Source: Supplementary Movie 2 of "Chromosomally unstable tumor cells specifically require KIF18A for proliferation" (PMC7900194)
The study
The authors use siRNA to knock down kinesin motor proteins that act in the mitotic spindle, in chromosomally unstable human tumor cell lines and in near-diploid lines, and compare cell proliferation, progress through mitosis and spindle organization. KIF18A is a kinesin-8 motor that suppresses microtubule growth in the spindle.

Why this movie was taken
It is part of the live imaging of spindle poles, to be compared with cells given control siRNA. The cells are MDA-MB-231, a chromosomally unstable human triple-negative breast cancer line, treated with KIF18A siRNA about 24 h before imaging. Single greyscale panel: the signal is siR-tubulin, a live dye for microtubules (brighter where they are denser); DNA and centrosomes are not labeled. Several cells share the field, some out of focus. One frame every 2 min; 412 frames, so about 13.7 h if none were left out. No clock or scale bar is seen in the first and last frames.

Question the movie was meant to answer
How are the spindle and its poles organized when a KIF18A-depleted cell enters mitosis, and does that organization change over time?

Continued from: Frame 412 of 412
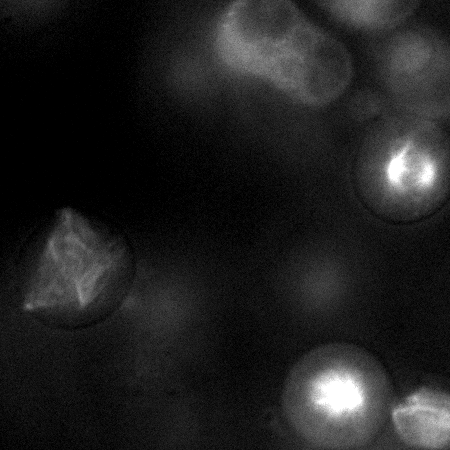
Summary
The spindle of an MDA-MB-231 cell depends on minus-end focusing and pole cohesion to withstand forces from chromosomes and cortex. KIF18A normally damps kinetochore-microtubule growth, so its loss should alter those forces. One KIF18A siRNA-treated cell, followed throughout, had two weak microtubule foci at 0 min and a two-poled spindle by 4–6 min. Its pole focus loosened and recovered, with two poles, until about 266 min. From 268 to 284 min one pole divided into two foci that moved apart and never rejoined; by 340–354 min all three poles were plain together. They persisted, although rolling sometimes hid one. From about 550 min poles moved out to the cortex; at 700–758 min bundles bowed and tangled, then refocused into a three-pointed array by 822 min. The cell stayed round without visible anaphase or furrow, probably because its checkpoint remained unsatisfied. A control-siRNA cell with the same dye reached anaphase with two poles in about 90 min. A second cell entered mitosis at about 424–440 min and left view by 570 min. A later neighbor mostly appeared two-poled; another showed two bright halves at about 690–698 min before becoming a saturated, star-like mass.

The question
The movie answers partly. In the followed cell, organization clearly changes: it builds two poles first (by frame 4, still present at frame 134), one pole divides at frames 135–143, and three poles, plain at frame 178, remain recognizable at frame 412. Multipolarity therefore arose during mitosis rather than at entry, after about four and a half hours. The route is less certain: pole fragmentation fits best, and KIF18A inhibition elsewhere gives multipolar spindles and fragmented centrosomes [PMC10824666], but centriole disengagement or unclustering of extra centrosomes would look similar without a centrosome label. Long delay alone can fragment centrosomes and disengage centrioles [PMC5474744]. Yet in the study's movie of a cell given KIF18A and MAD2 siRNAs, a third pole shows within about 15 min of spindle assembly, so long arrest isn't required. Neighbors with two poles suggest the outcome varies, though their mitotic entry is unseen. One cell can't establish that KIF18A loss was the cause.

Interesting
1. The poles of the arrested cell reach the cortex late (about frames 278–412), and bundles bow strongly at frames 360–370 and 376–380. Dynein pulling or overgrown microtubules pushing could explain this; bowed bundles suggest some compression. I'm fairly sure of the position, unsure of the force. Laser-cut the bundles and watch pole recoil, or deplete LGN or NuMA, also checking pole focus.

2. Mitotic cells differ greatly in siR-tubulin signal: the neighbor and star-like cell saturate while the arrested cell stays dim, its brightest tubulin falling by nearly half from about 6 h to the end. This could reflect dye uptake, efflux or bleaching, microtubule density, or time in mitosis. The difference is clear, its cause unknown. Compare tagged tubulin with the dye, with and without efflux inhibition, and vary dye dose to test whether it affects arrest or poles.

3. The elongated interphase-like cell at frame 412 has two tubulin-poor zones, possibly two nuclei left by slippage or failed cytokinesis. My confidence is low. Add a DNA label and track cells from mitosis, with control siRNA.

